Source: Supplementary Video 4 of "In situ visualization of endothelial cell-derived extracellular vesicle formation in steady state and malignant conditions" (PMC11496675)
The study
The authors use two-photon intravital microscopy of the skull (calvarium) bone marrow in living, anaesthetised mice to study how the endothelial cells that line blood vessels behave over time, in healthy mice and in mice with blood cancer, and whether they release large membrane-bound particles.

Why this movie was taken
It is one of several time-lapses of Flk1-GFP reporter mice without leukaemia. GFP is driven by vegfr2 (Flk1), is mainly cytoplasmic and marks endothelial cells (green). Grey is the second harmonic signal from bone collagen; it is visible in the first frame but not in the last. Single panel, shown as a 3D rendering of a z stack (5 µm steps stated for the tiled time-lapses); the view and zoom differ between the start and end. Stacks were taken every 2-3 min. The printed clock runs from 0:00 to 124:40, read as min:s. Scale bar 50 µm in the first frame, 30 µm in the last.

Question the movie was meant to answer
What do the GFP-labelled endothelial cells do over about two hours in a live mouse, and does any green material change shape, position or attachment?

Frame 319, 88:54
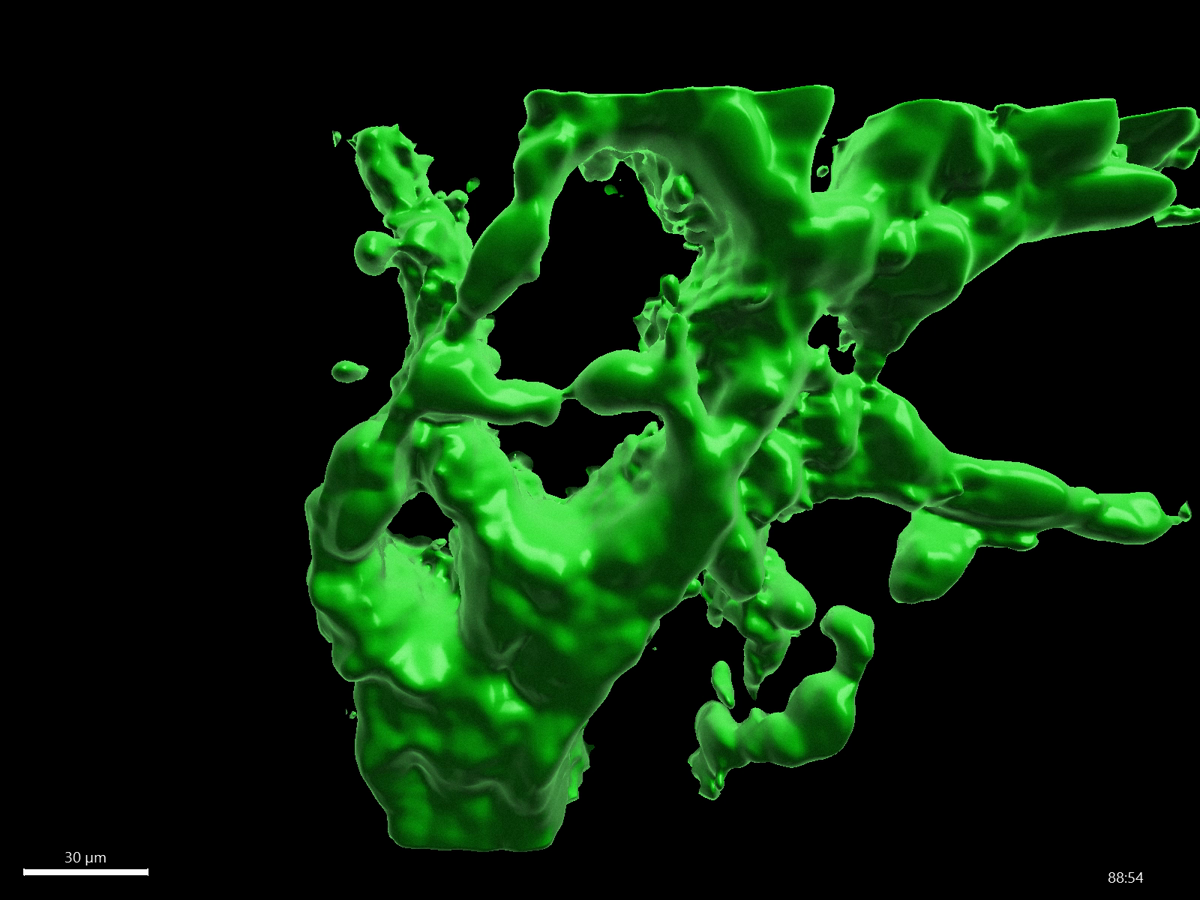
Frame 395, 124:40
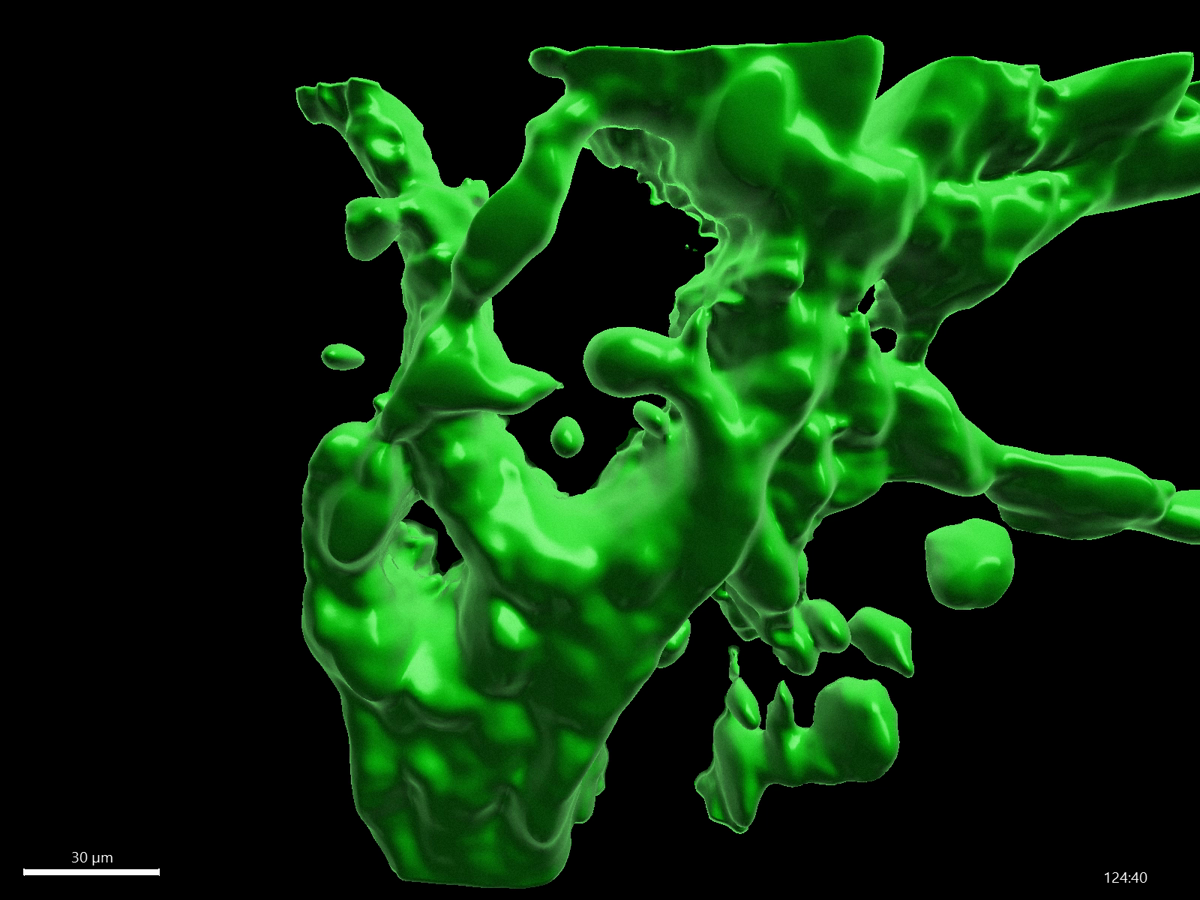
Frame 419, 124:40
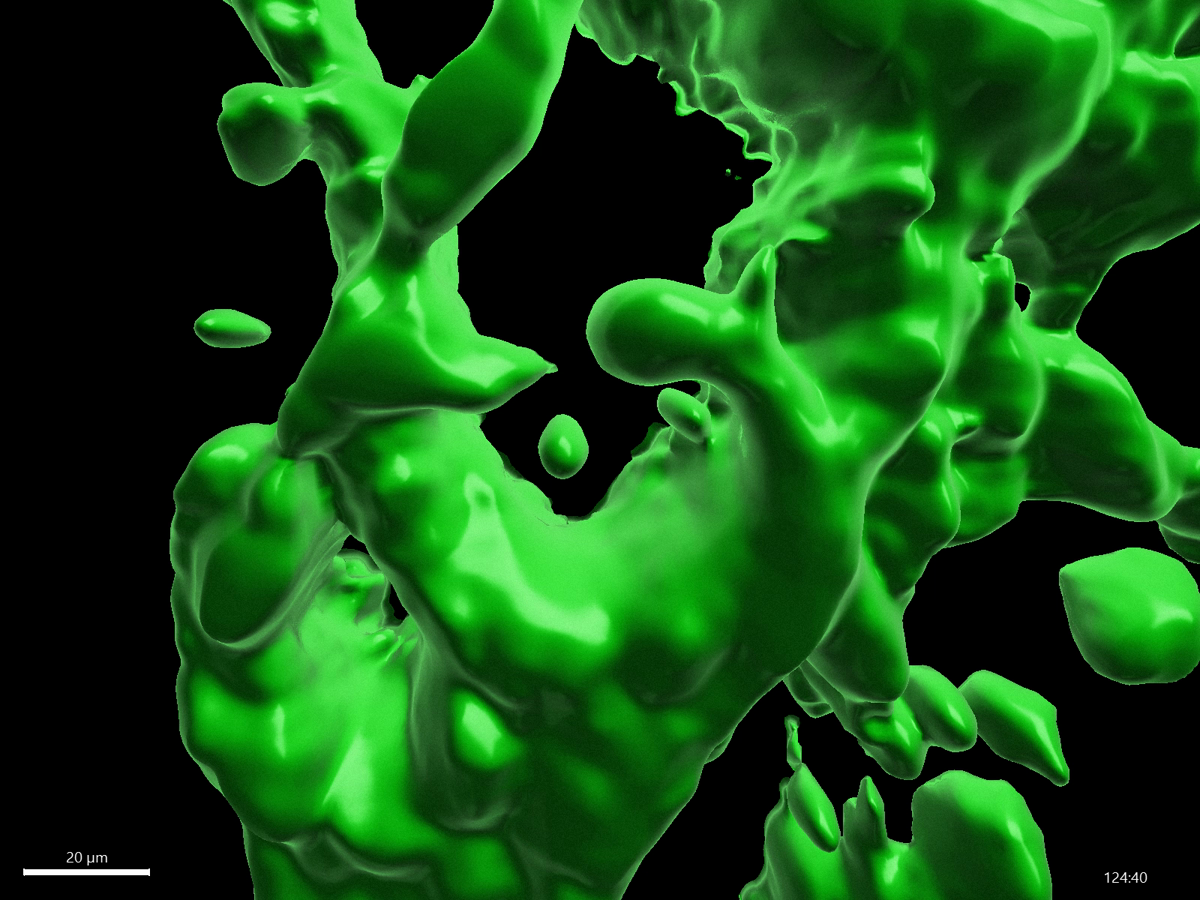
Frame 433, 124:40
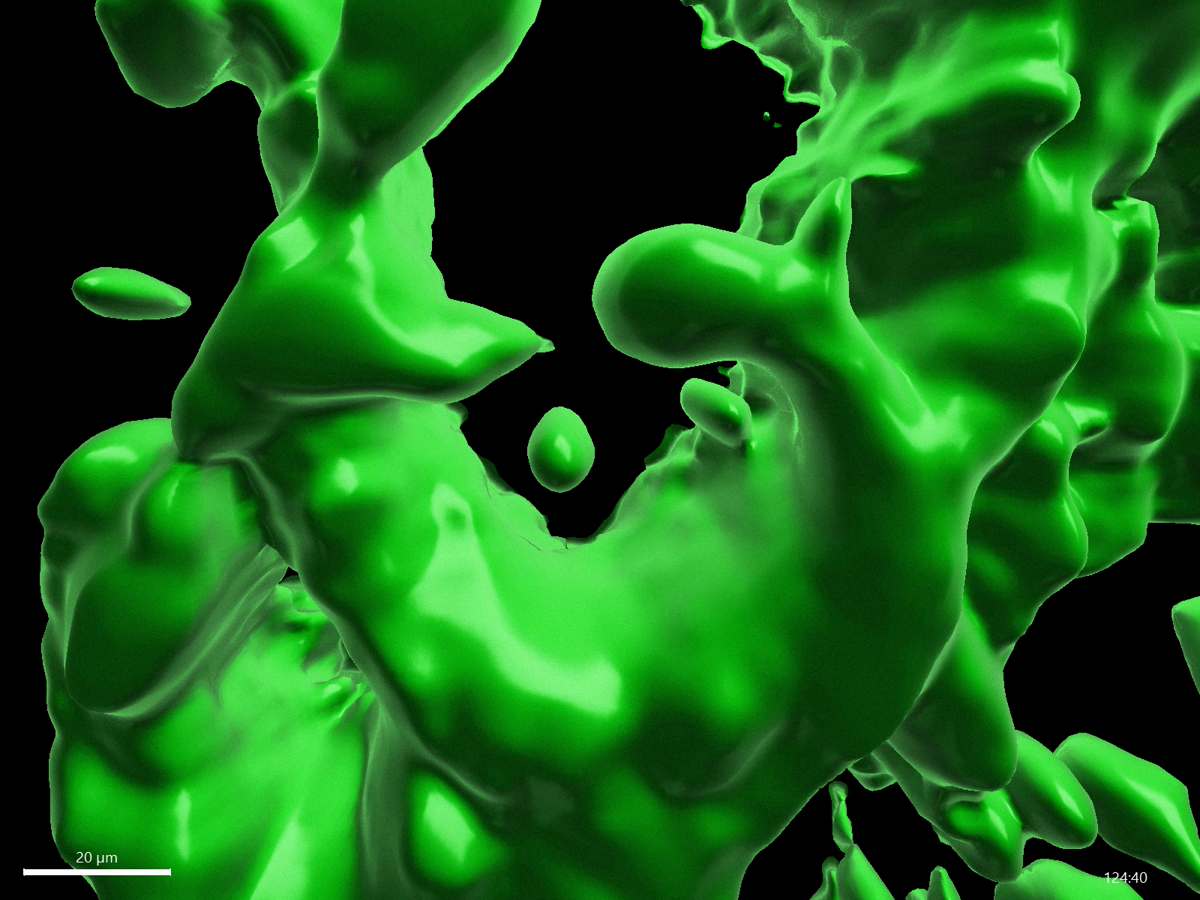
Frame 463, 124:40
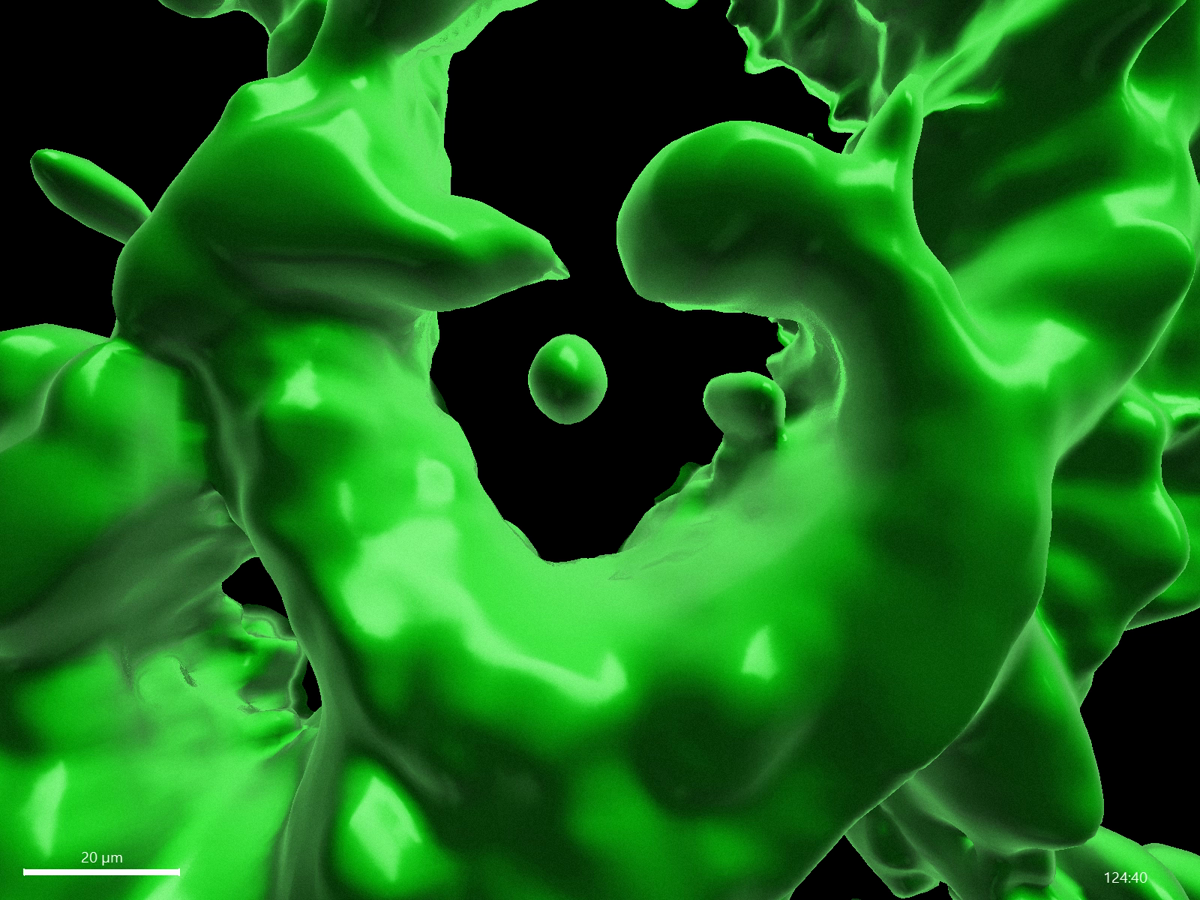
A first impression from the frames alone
A GFP-filled droplet appears where an endothelial bridge parts, and stays beside it in a healthy mouse. Seen: the bridge is open at about 96:34. At 99:18-101:29 a droplet of roughly 8 by 11 µm hangs between its ends, with a drawn-out stump pointing at it. The droplet touches the bridge on and off, then stays clear from about 116:16 to 124:40. At the last time point it stands apart from several angles, and in the brightness view no GFP strand joins it. Inference: a large piece of endothelial cytoplasm pinches off a thinned process. This is the best candidate here for release of a large membrane-bound particle, and no leukaemia is present. Alternatives are a GFP-poor tether, a small piece of another GFP cell, or a fragment held by a phagocyte.

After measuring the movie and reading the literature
Published vesicle-release event, seen again with rendering caveats
In one healthy mouse a small green blob appears under a thin strand of vessel-lining cell and then stands apart from it, which is the very event the authors published as vesicle release; the rendering makes it look about twice too wide, and whether the membrane is really cut was not tested.

The tests that would prove release cannot be run here: there are no raw stacks and no membrane, nuclear, plasma or macrophage label. What can be said is narrower, and it is already published. Fig. 1g(ii) of the source paper is this field, with the knob marked 'Bleb' at 79:20 and the droplet marked 'EV' at 102:00 and 119:00. The text presents such events as direct release by endothelium in healthy mice.

What is seen is one event. A thin strand joins two swollen endothelial arms. A detached body of droplet size is found below its neck in 0 of 34 usable stacks up to 96:34. From 99:18 the droplet is visible in 10 of 10 stacks, detached in 7 and joined by a fine tip in 3. In the last intensity view it stays separate at all four levels used, and six-fold gain shows no strand. That is not noise.

Several measurements go against a simple pinch-off. The stack at 93:50-96:01 is empty and the next one may be dim, so release is only placed between 91:05 and 99:18. The strand was open in four earlier stacks without leaving a droplet, and it is drawn intact in five stacks after the droplet appears. Threshold effects on a thin neck would explain this, and parting cannot be called the trigger. The knob is present from 1:54. The droplet is not the only detached body: another persists in 32 of 35 usable stacks from about 27 min, and a round one comes and goes by the upper right post. The droplet scatters by under 1 um over about 22 min, which suits a tether or a holding cell as well as a free fragment.

The size is also inflated. In the same view the rendered surface is 1.7-2.5 times as wide as the signal, depending on display level. At half display level the body is 2.9-3.6 um across and 5.8-8.7 um long. The short axis agrees with the paper's 3.5 um; axial blur probably adds length (inference).

Of four other movies opened, three show a detached GFP particle or an EV label, but two of those look like one event; none shows a bridge parting with a droplet. Supplementary Figs 3-5 give other EV events and Annexin V images. The nearest earlier paper opened, PMC5766835, describes endothelial breakage and 1-4 um GFP debris in AML mice.

I give a separated fragment about 65%, a hidden tether about 22%, another cell or an arriving particle about 11%, and artefact about 2%. Separation of visible GFP is seen; membrane scission, source and cause are untested.

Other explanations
1. Still tethered by a GFP-poor or sub-resolution strand: about 22%. For: tip contact in 3 of 10 stacks, and almost no movement. Against: no strand at x6 gain; contact may be surface smoothing.
2. Another GFP cell or process entering view, or a particle arriving from elsewhere: about 11%. For: 5 um z steps, the empty stack, and other detached bodies in the field, one of which comes and goes. Against: first seen hanging at the neck, then stays in 10 of 10 stacks.
3. Pure threshold or noise artefact: about 2%. Against: bright in the intensity view, and 0 of 34 false detections before the event in the same window.
A fragment held by an unlabelled phagocyte is a form of the best reading after release; it is untested here and is included in the 65%.

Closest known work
PMC11496675 (source, opened): the same event in Fig. 1g(ii). Nothing is left as new biology; only the rendering and timing caveats are mine.
PMC5766835 (passages opened): Flk1-GFP calvarium imaging, endothelial breakage into fragments and 1-4 um GFP+ debris with intact membrane; same reporter and tissue, but described in AML mice and without this healthy-mouse release.
PMC4401649 (passages opened): zebrafish pruning, where the last bridging cell's extension detaches; no released droplet in the passages read.
PMC4401640, PMC3795766, PMC5919759, PMC10661946: listings only, not opened.

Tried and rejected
Bridge parting as the trigger: rejected as stated (4 earlier openings without a droplet, 5 intact stacks after it). Material balance by silhouette area: inconclusive. Automatic minimum bridge thickness: not used alone, as columns mix structures. 8x11 um as true size: rejected. 'Over twice as wide' as a single figure: narrowed to 1.7-2.5 times depending on display level. Uniqueness of the droplet: rejected, since another detached body persists in 32 of 35 stacks. Videos 2 and 3 as two repeats: rejected, as they look like the same vessel. Tether at low display level: none found at x6 gain, but raw data could hide one.

